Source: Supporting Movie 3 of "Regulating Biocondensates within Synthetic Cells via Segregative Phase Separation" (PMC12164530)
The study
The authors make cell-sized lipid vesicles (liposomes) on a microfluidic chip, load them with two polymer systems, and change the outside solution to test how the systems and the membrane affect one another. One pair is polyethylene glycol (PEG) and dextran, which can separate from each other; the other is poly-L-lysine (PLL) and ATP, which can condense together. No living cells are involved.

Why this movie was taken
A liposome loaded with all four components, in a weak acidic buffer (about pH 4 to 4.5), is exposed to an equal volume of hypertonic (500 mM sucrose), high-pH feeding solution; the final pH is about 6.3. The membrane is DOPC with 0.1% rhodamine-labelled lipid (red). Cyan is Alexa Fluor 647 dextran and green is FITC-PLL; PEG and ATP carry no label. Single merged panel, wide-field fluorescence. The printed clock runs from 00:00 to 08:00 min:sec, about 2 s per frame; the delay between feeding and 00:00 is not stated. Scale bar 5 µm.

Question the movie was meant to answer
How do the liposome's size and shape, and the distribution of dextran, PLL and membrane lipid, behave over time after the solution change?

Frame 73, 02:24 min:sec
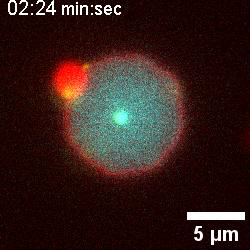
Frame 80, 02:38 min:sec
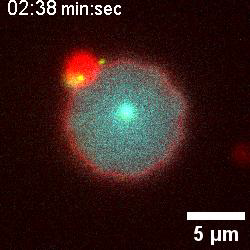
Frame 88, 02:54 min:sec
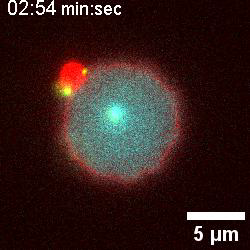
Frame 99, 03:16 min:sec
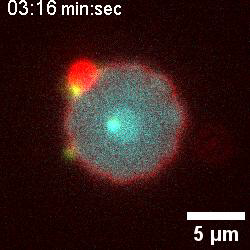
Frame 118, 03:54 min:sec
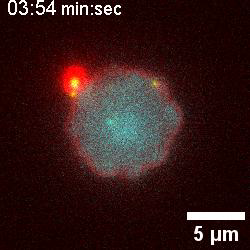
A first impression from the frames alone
A compact PLL-dextran droplet appears before the large dextran domain and stays at its edge, as if it seeded or anchored it. Seen: the compact droplet carries both dextran and PLL by 02:20-02:24. A dextran halo builds around it from about 02:38. By 03:12-03:38 the halo is a wider, off-centre dextran region with the droplet at its edge. At 04:30 a rounded dextran domain about 2.8 µm wide is present without the core. Established: a foreign surface can lower the nucleation barrier for liquid-liquid demixing, and a small droplet can sit at the boundary between two liquids. Inference: a PLL-ATP condensate that takes up dextran may have been the nucleation site for PEG-dextran demixing. That would be a direct coupling between the two polymer systems rather than two parallel responses. The onset falls within a focus excursion near 02:08-02:20, so the true order is uncertain.

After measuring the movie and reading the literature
Polylysine signal precedes dextran domain; seeding untested
In the one synthetic cell filmed, polylysine signal gathered near the centre about 6 to 14 seconds before dextran did and a small droplet rich in both was seen before the larger dextran patch, but focus changes blur the order, the droplet later vanished while the patch stayed, and nothing here tests whether the droplet seeded the patch.

What is missing comes first. Seeding needs liposomes without polylysine or ATP, sections in depth, and many vesicles with both onsets timed. None exists here: this is one liposome, and 0 of 4 other movies opened shows an onset. What follows is order and position, not cause.

Seen: a compact spot rich in dextran and polylysine sharpens at frames 70-73, and a wider dextran region is then seen with the spot off-centre. The authors' split channels at 194 s show the spot in both.

The onset is earlier than the first reader thought. Against homogeneous frames 28-45, polylysine signal in the middle exceeds 3 SD from frame 52 and dextran from frame 59, or frames 52 and 56 at 2 SD. So polylysine leads by about 8-14 s, before focus is lost, and the two humps overlap within 0.5 µm in 6 of 6 frames at 56-61. This supports the first reader's order. Against a simple seed, the humps separate during the focus loss at frames 62-68, revealing at least two polylysine bodies, and the early one cannot be followed to the later spot. An out-of-focus body drifting inward could also mimic the lead.

Other parts are weaker. The sudden appearance coincides with refocusing. The spot is clipped until about frame 95, so its growth is unmeasurable. Integrated dextran excess does not rise after frames 77-81, so some halo growth may be focus. Anchoring is not supported: the spot is gone by about frames 129-136 and the domain remains central for about another minute. The spot's distance to the domain is hardly tighter than to the vesicle centre. Outline roughening begins near frame 68, but its pattern does not match the later petals, so it does not show domains forming elsewhere.

The source paper covers the structure: condensates enriched in dextran inside dextran-rich domains. It also reports that in double emulsions either separation may come first, with the same end state, and shows dextran domains without coacervates in another buffer (legend only). Its figure of this liposome skips from 76 to 194 s, so the order here is not plotted. The nearest other paper opened has dextran droplets first.

I judge two separations responding to one trigger most likely (65%), with seeding possible (15%). What is left as new is a timed lead in a single liposome.

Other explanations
A. PLL condensate seeded luminal dextran demixing: about 15%, 1 of 1 consistent in order. For: PLL lead and overlap; compact spot seen before the broad domain. Against: the PLL body is not followed continuously to the later spot (hump positions diverge at 62-68); bright PLL spots sit at the rim from about 00:08-00:20 without an obvious dextran domain growing on them (supplied frames; inside or outside unknown); 43% of dextran petals contain no coacervate at 20 min, though dissolution could explain that.
B. The spot is a small PLL-loaded dextran-rich droplet, not a coacervate, later merging into the domain (overlaps the others; about 30%). For: compact dextran+PLL spots in Fig 3b under conditions the authors treat as without coacervation. Against: PLL signal leads dextran; spot and domain stay distinct for about a minute.
C. Spot and domain at different depths, superposed (about 20%, overlaps). For: wide-field; the spot's distance to the vesicle centre (0.89 ± 0.24 µm) is nearly as tight as to the domain (0.84 ± 0.19). Against: they stay close through a focal change.
D. The spot anchors the domain: not supported (0 of 1): the domain stays central from about frame 136 to 165 without it, then goes to the wall by about frame 179 (supplied frames).
E. Display artefact: under 5%; the authors' split channels at 194 s show the spot in both.
F. The PLL lead is an out-of-focus membrane-bound PLL body drifting into the aperture: about 35%, would remove the main support for A.

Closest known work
PMC12164530 (source, opened): nearest; same liposome and structure, and it states that either separation may come first in double emulsions. Left over: a timed PLL lead in one liposome.
PMC10847435 (opened): coupled segregative and associative separation in an evaporating dextran/PEO/lactoferrin/ovalbumin droplet; dextran droplets first, proteins recruited after; no membrane, opposite order.
PMC11483777 (opened): commentary on controlled nucleation of one condensate phase in another (amylose/DNA); no PEG-dextran or vesicles.
PMC6465328, PMC4141154: search openings only; PEG/dextran in giant vesicles without PLL/ATP, and RNA exchange in ATP/PLL coacervates and PEG/dextran.

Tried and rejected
Raw green as PLL (contains dextran cyan). G-B or peak growth in the clipped core. Frame 70 as onset (focal shift). My first-draft claim of simultaneous onset with a PLL lead 'near noise': withdrawn after a check. My first-draft claim that petals form elsewhere before the core: withdrawn, because the early roughness pattern is negatively correlated with the later one and no equally defocused control exists. Constant offset as proof of attachment. Two-Gaussian fits before frame 70 and at 81, 82 and 89 are unstable. No exact duplicate frames.

